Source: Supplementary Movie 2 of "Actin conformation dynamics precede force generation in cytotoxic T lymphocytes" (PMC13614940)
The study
The authors express two fluorescent F-actin probes in primary mouse cytotoxic T cells (OTI CD8+ T cells) and film them on soft gels containing fluorescent beads. Bead displacement is used to calculate the force a cell exerts on the gel (traction force microscopy). Some cells receive drugs against the cytoskeleton.

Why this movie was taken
It is the vehicle control (DMSO, 1:1000) for the drug-treated cells. One cell crawls on a polyacrylamide gel (stiffness 2.17 kPa) coated with the adhesion molecule ICAM-1. Yellow is eGFP-utrnWT, the wild-type actin-binding domain of utrophin; magenta is mApple-utrnLAM, a mutant version with altered F-actin binding. Both are made from one plasmid. Cyan is 0.2 µm far-red beads in the gel. Single merged panel, spinning-disc confocal, maximum intensity projections. The printed clock runs from 0 to 100 s over 11 frames, about 10 s apart. Scale bar 5 µm.

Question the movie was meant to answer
Where in a crawling control T cell is each of the two actin probes found, and how do their distributions and the cell's shape change over time?

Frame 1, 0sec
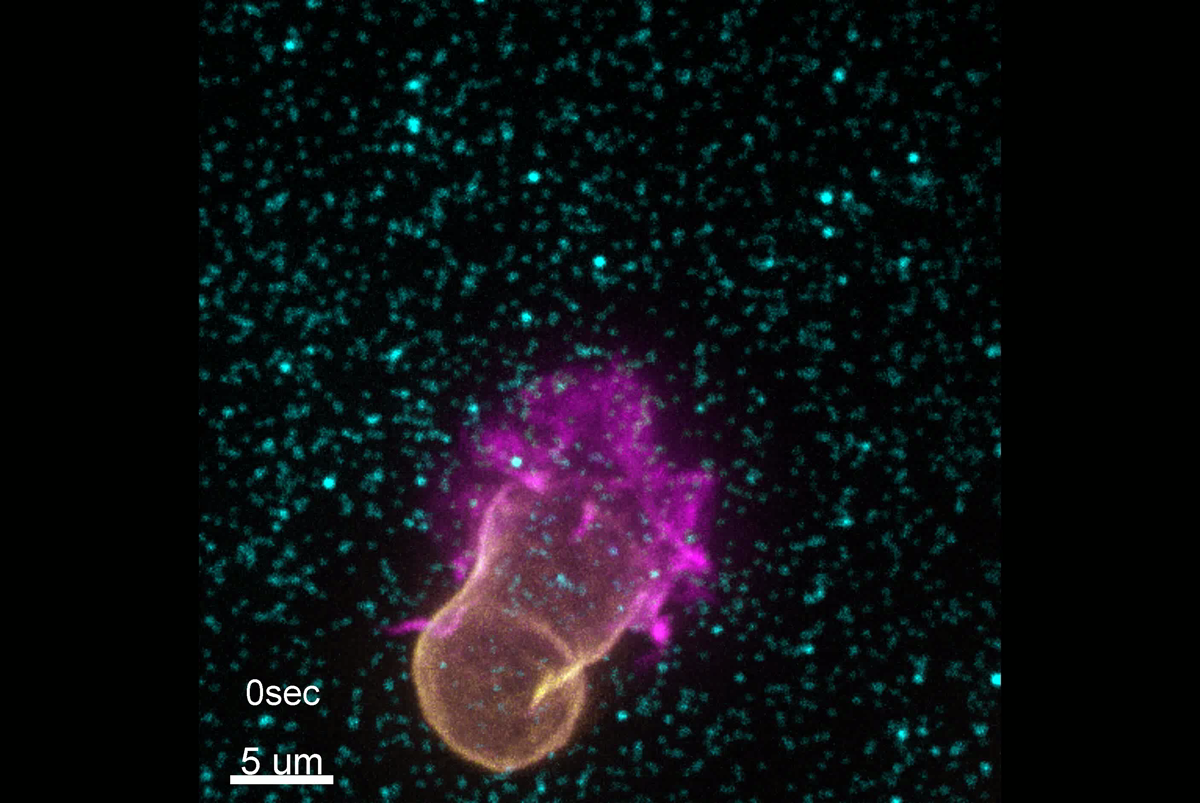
This cytotoxic T cell is already polarised for crawling, with two differently labelled actin compartments. T cells normally migrate on ICAM-1 by binding it through the integrin LFA-1. Arp2/3-driven branched actin pushes out a thin, fast-turnover lamellipodium, while myosin II contracts the cortex of the body and the trailing uropod. The two utrophin probes come from one plasmid, so their separation should reflect different preferences among actin filaments (age, tension or conformation) rather than uneven expression. The beads report gel deformation, but a single frame without an unstressed reference gives no force.

Here utrnLAM dominates a broad, ragged sheet at the presumed front, with its brightest patches in ruffles or folds along the flanks and a few short spikes further back. utrnWT is scarce in that sheet and instead outlines the smooth cortex of the body and a rounded rear bulb about 8 µm across. Both probes overlap along the sides of the body. A waist separates body from bulb, and on one side utrnWT concentrates in a streak running into the bulb, probably a cortical fold or contractile bundle at the neck. The waist suggests that the cortex is squeezing there, though only later frames can show contraction or confirm the direction of travel.

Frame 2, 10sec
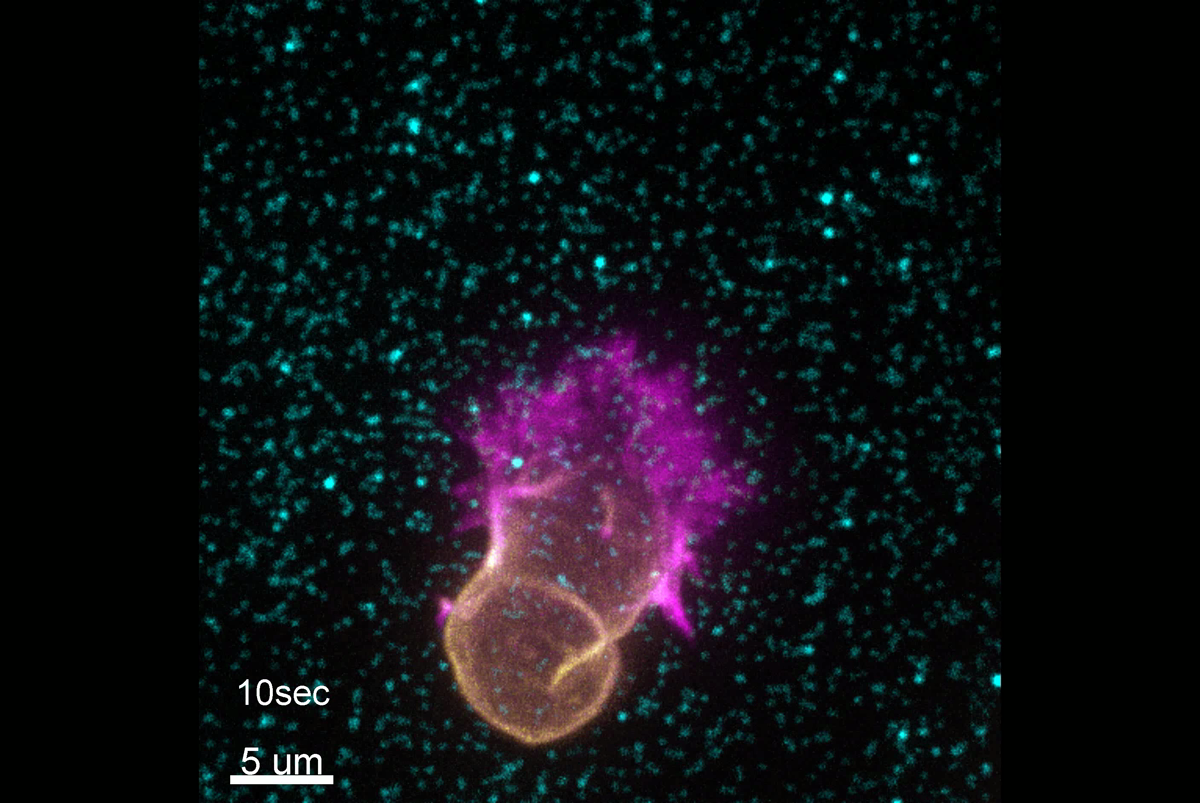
The T cell is crawling with its utrnLAM-rich sheet in front, which confirms the direction of travel. The rear bulb has advanced about 2 µm in 10 s (roughly 12 µm/min), swinging partly sideways, while the sheet has pushed forward by over 1 µm and widened on the flank the bulb swings toward. On the opposite flank, the sheet has thinned to short spikes beside a sharper body edge bright in both probes. This probably reflects new branched-actin assembly favouring one side as older protrusions retract or fold against the body, though flow of existing actin could contribute. At the neck on that flank, a utrnLAM-rich spike about 2 µm long retracts to a nub that still carries more utrnLAM than utrnWT.

utrnWT still marks the bulb and neck and remains sparse in the sheet, so the probe separation survives rapid remodelling. The bulb and waist keep nearly the same size while moving forward, as does the utrnWT streak, now somewhat dimmer. This fits a cortex under steady tension drawing the rear along; the interval does not show the active squeezing I suggested earlier. Nearby bright beads scarcely move, so no large gel displacement is evident by eye.

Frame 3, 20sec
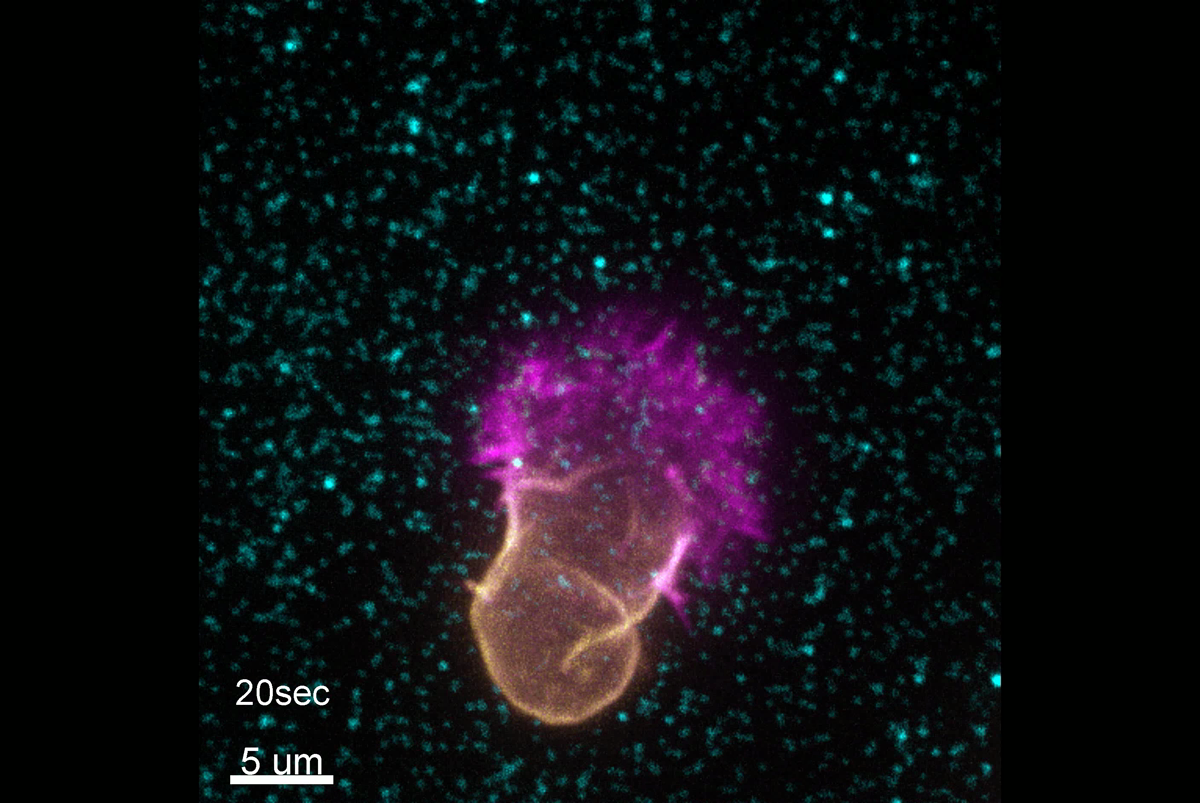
The T cell keeps crawling at a similar pace, its rear bulb advancing about 1.7 µm and still swinging toward the flank where the sheet widened earlier. The utrnLAM-rich sheet extends about 1 µm further forward and still spreads on that flank, probably through continued branched-actin assembly, so front and rear remain roughly matched.

Behind the sheet, protrusions are being cleared. On the widened flank, a broad utrnLAM spike has thinned and dimmed while its tip stayed nearly fixed over the gel, suggesting a retraction fibre still attached to ICAM-1. The body edge beside it has become a bright bar carrying both probes. On the other flank, the nub at the neck keeps nearly the same length but switches from mostly utrnLAM to mostly utrnWT. Together these changes suggest that leading actin becomes, or is replaced by, utrnWT-binding cortex as the body catches up, although differing probe exchange could also contribute.

The neck and its utrnWT streak travel with the cell without clear tightening.

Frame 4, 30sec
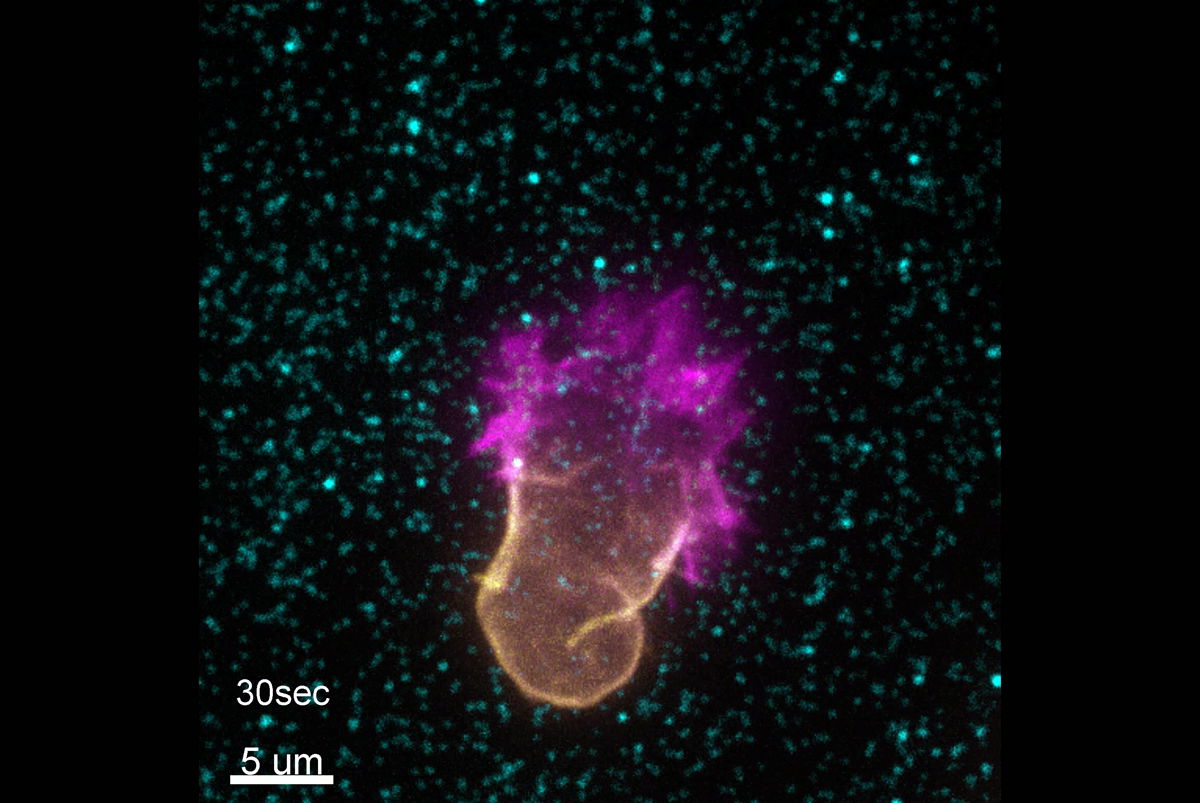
The T cell's front switches from smooth spreading to uneven protrusion. The middle of the utrnLAM-rich sheet still advances by about 1 µm, but the flank that had been widening pulls in by about 1 µm. The sheet breaks into pointed lobes with dimmer gaps, and bright utrnLAM patches form in the lobes. Local loss of branched-actin assembly, with membrane folding or lifting off ICAM-1, would explain this; a projection cannot separate them.

The rear slows too: the bulb advances only about 0.8 µm while the neck hardly moves, so the bulb shortens slightly. The cortical line across the neck fades over much of its length, perhaps as a fold flattens and bulb contents move forward. The waist does not visibly tighten.

The handover to utrnWT continues at different paces: the small neck projection now matches the utrnWT-rich cortex around it, while the bright flank bar shifts only slightly and still carries more utrnLAM than utrnWT. The retraction fibre beside it has nearly gone, consistent with detachment. Nearby bright beads stay put.

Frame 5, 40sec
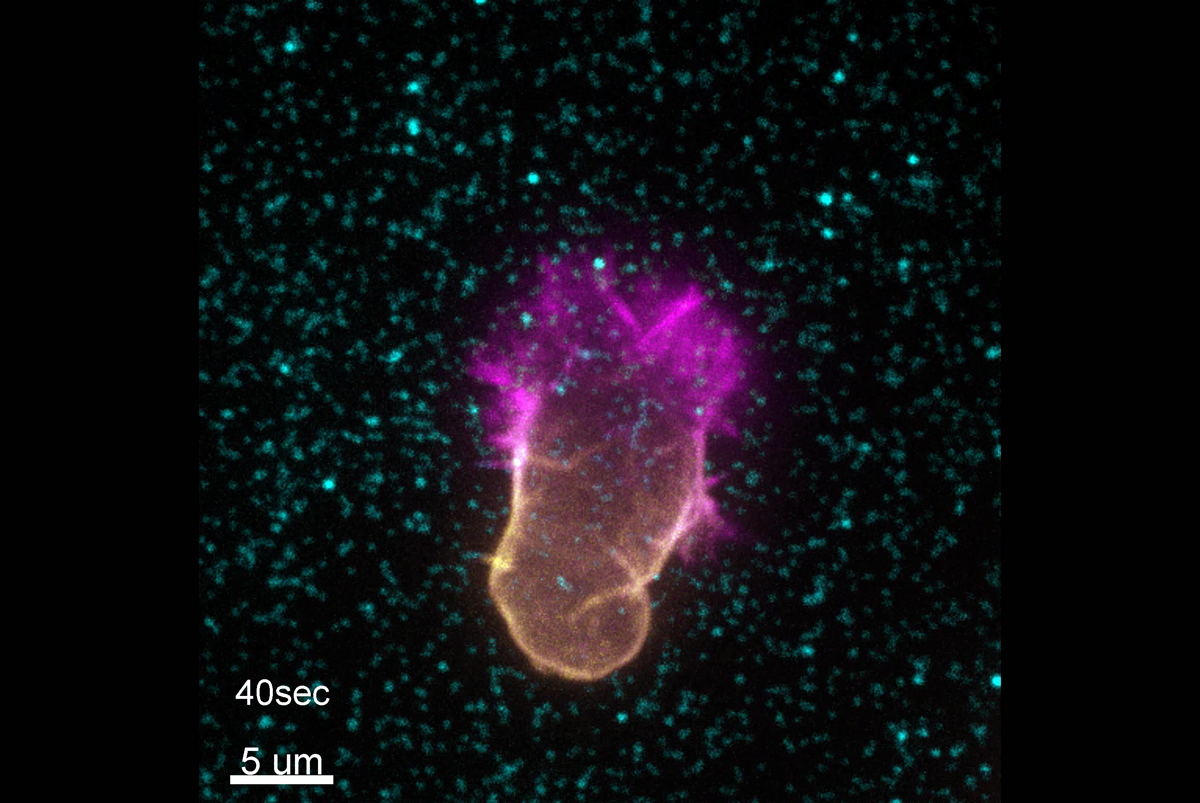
The T cell resumes broad protrusion at the front. The utrnLAM-rich sheet fills the gaps between last interval's lobes and extends about 1.5 µm, most likely through renewed branched-actin assembly. Two straight utrnLAM-rich bars now meet in a V inside the sheet. One lies close to a former lobe edge, so overlapping or folded membrane is plausible, though bundled filaments would look similar.

Behind the sheet, the flank protrusions shrink to a tuft and short spikes, and a sharp body edge carrying both probes now reaches further forward, past sites that lay within the sheet. This supports conversion or replacement of leading actin by cortex as the body advances. The flank bar still holds slightly more utrnLAM than utrnWT, so its handover is gradual.

The rear recovers speed: the bulb moves about 1.3 µm and the neck about 1 µm. The waist persists without obvious tightening, the utrnWT streak dims, and nearby bright beads hardly move.

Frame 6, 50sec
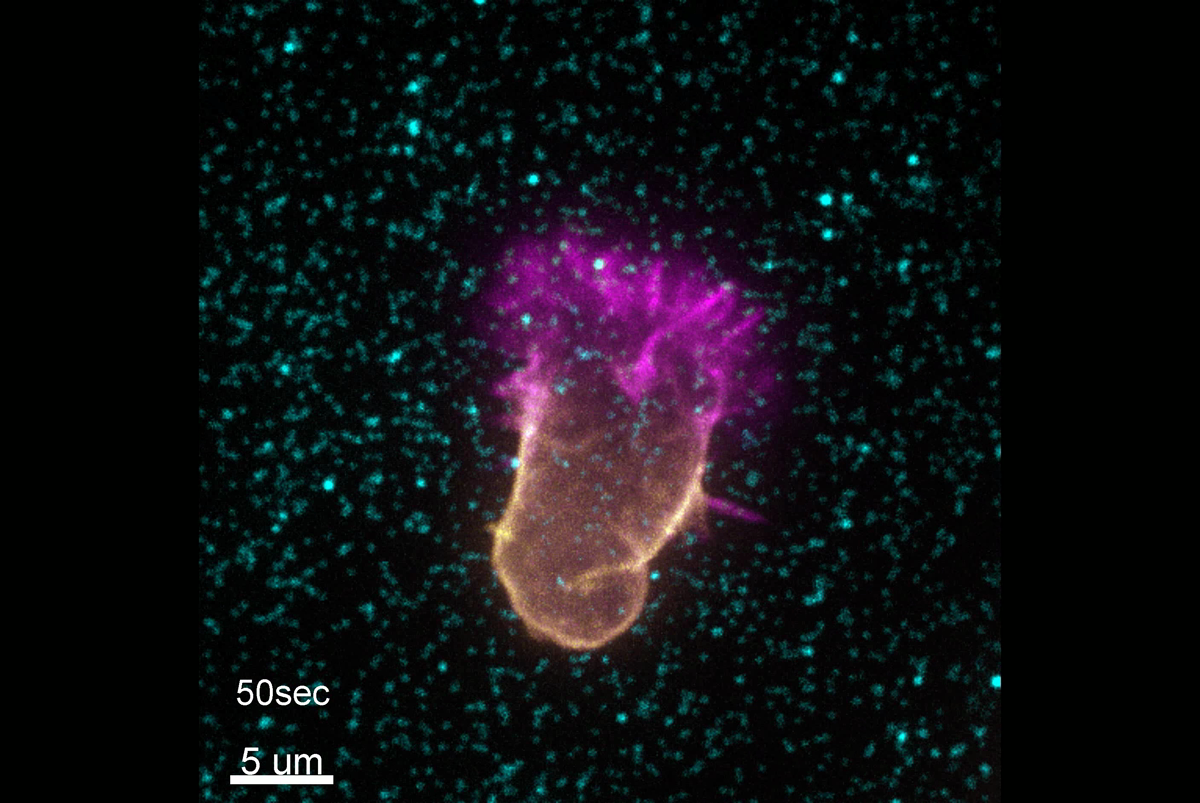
The T cell keeps crawling while the actin sheet at its front reorganises. The utrnLAM-rich edge advances by about 1 µm and throws out splayed spikes and ridges on one flank. One arm of the V has dissolved. The other has lengthened into a curved ridge, its inner end now a bright patch about 2 µm closer to the body. This favours a membrane ruffle folding rearward, perhaps helped by retrograde actin flow, over a fixed bundle.

On the flank behind the sheet, the tuft gives way to one straight utrnLAM-rich spike. Its tip reaches over 1 µm beyond the earlier tuft, so local filopodium-like growth is likelier than a purely passive retraction fibre. The body edge at its base shifts toward utrnWT, continuing the handover to cortex.

The bulb's rear moves about 1.6 µm and the neck slightly less, so the bulb shortens a little. The waist and utrnWT streak travel along without clear tightening, and bright beads stay put.

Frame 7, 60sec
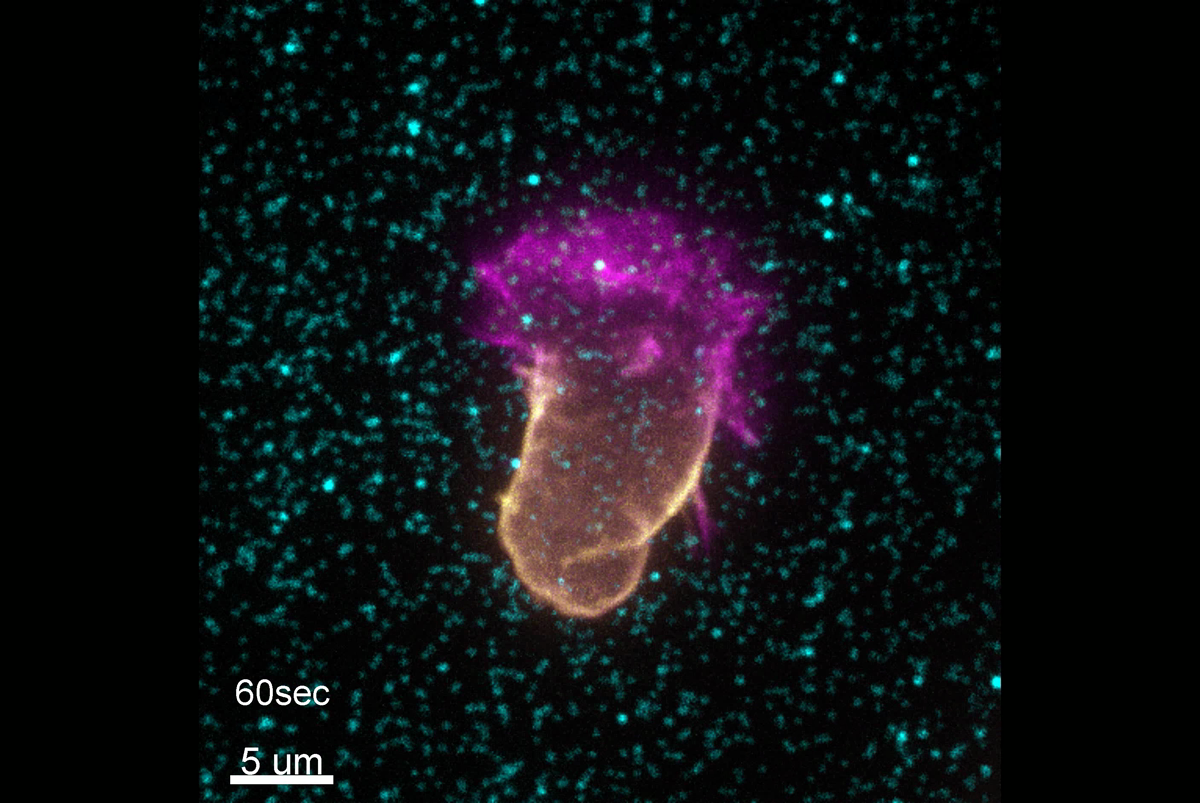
The T cell consolidates its front while its rear keeps pace. The splayed spikes merge into a broader utrnLAM-rich band that advances about 1 µm, with a dimmer zone behind it. This fits branched-actin assembly concentrated near the leading edge, with less actin or a different network further back.

The curved ridge breaks down to a compact patch that moves forward roughly with the cell. It is therefore probably a collapsing ruffle carried on the cell, and further rearward flow over the gel is not evident.

On the flank, the long utrnLAM spike no longer points outward; a spike near the same base now points rearward. The original may have let go and swung back as the body passed, although growth of a neighbouring short spike is also possible. The opposite tuft shrinks and its body edge gains utrnWT, continuing the handover.

The bulb's rear advances about 1.5 µm and the neck about 1.1 µm. The utrnWT streak sharpens without clear tightening of the waist, and nearby bright beads stay put.

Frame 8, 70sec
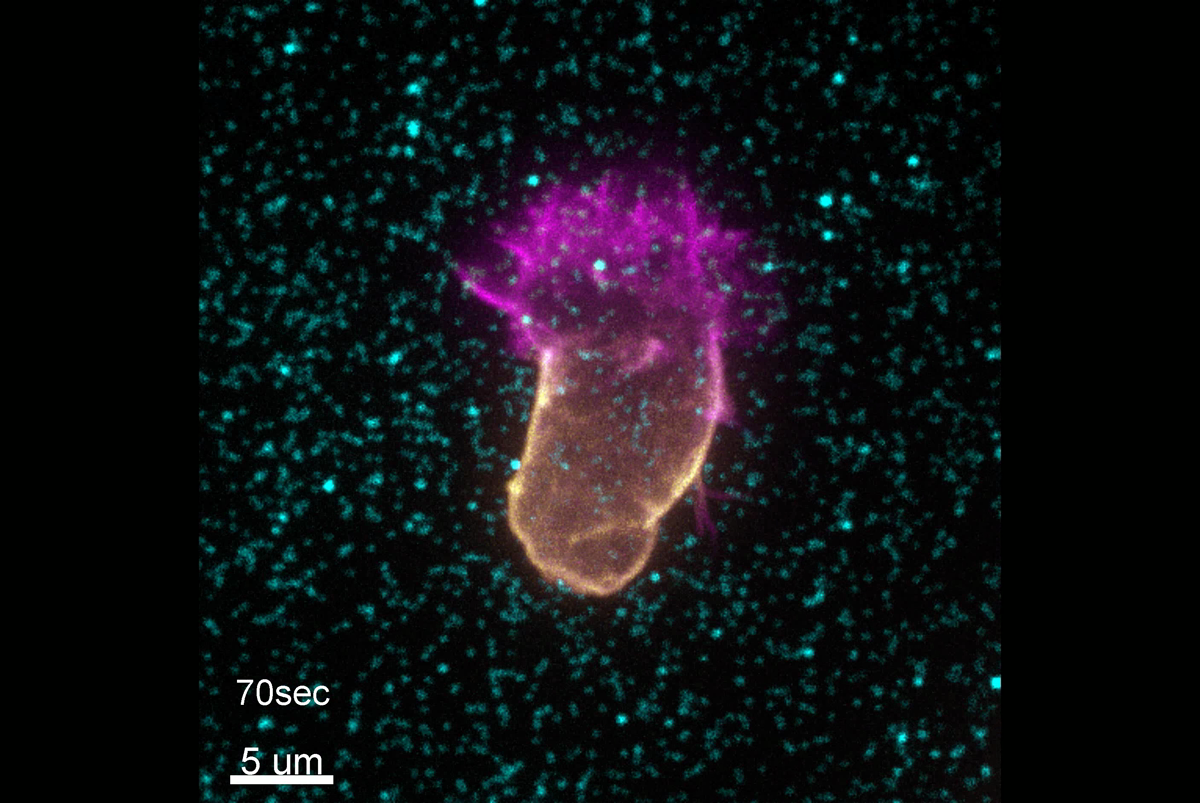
The T cell keeps protruding steadily, its front gaining slightly more ground than its rear. The utrnLAM-rich sheet extends about 1.5 µm, and its band of the last interval breaks into forward-pointing ribs and spikes. Continued branched-actin assembly probably drives the advance, with the ribs being either filament bundles or membrane folds. The bulb's rear moves about 1.1 µm and the neck a little less.

At the sheet's rear corner, one flank collapses into a long, sharp utrnLAM spike, as if the sheet retracts around a bundled or folded edge. On the other, the large rearward spike shrinks to a nub, and a smooth body edge carrying both probes extends further forward, continuing the handover to cortex.

The thin spike by the neck splits into fine, dim strands while its rear tip stays nearly fixed over the gel, now favouring attached retraction fibres. The internal patch fades and lags behind the advancing front. The utrnWT streak dims without clear tightening of the waist, and bright beads stay put.

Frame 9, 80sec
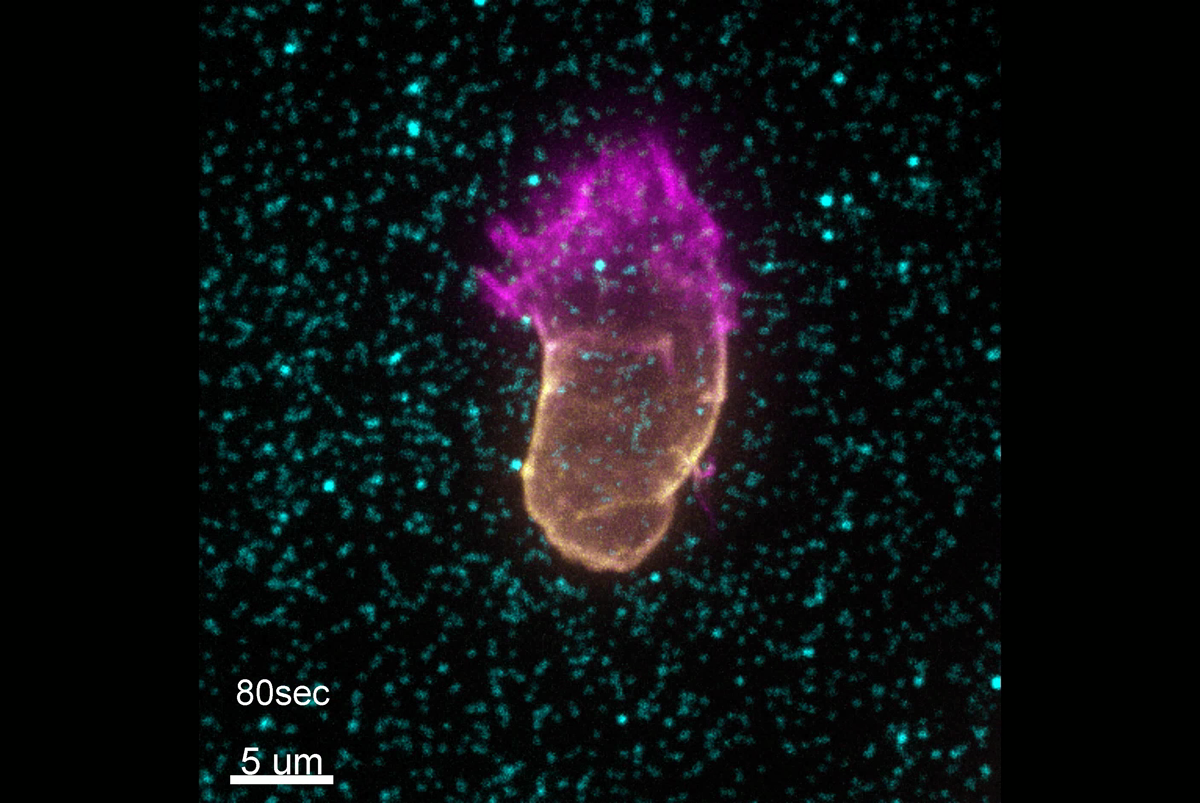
The T cell narrows its front into a wedge and surges ahead of its rear. The leading part of the utrnLAM-rich sheet gains about 2 µm while the bulb's rear advances only about 1.1 µm, so the cell lengthens by nearly 1 µm. Both flanks pull in, and the sheet's greatest width falls from about 15.5 to 13.5 µm. On one flank, the spikes outside a former rib disappear, leaving a bright, fairly straight margin. On the other, the long spike shortens by about 1 µm into a stub beneath a new lobe. Branched-actin assembly is probably concentrating centrally as the sides retract or fold, and folded membrane could account for the bright margins.

Behind the sheet, the rearward nub is absorbed, leaving a short inward ridge carrying both probes on a smooth edge richer in utrnWT. This supports the handover to cortex, with buckling a plausible cause of the ridge. The internal patch gives way to a faint transverse line carrying both probes, perhaps a fold where sheet meets body.

The retraction fibres dim to one faint strand and a small curl, suggesting partial release. The waist does not clearly tighten, and bright beads stay put.

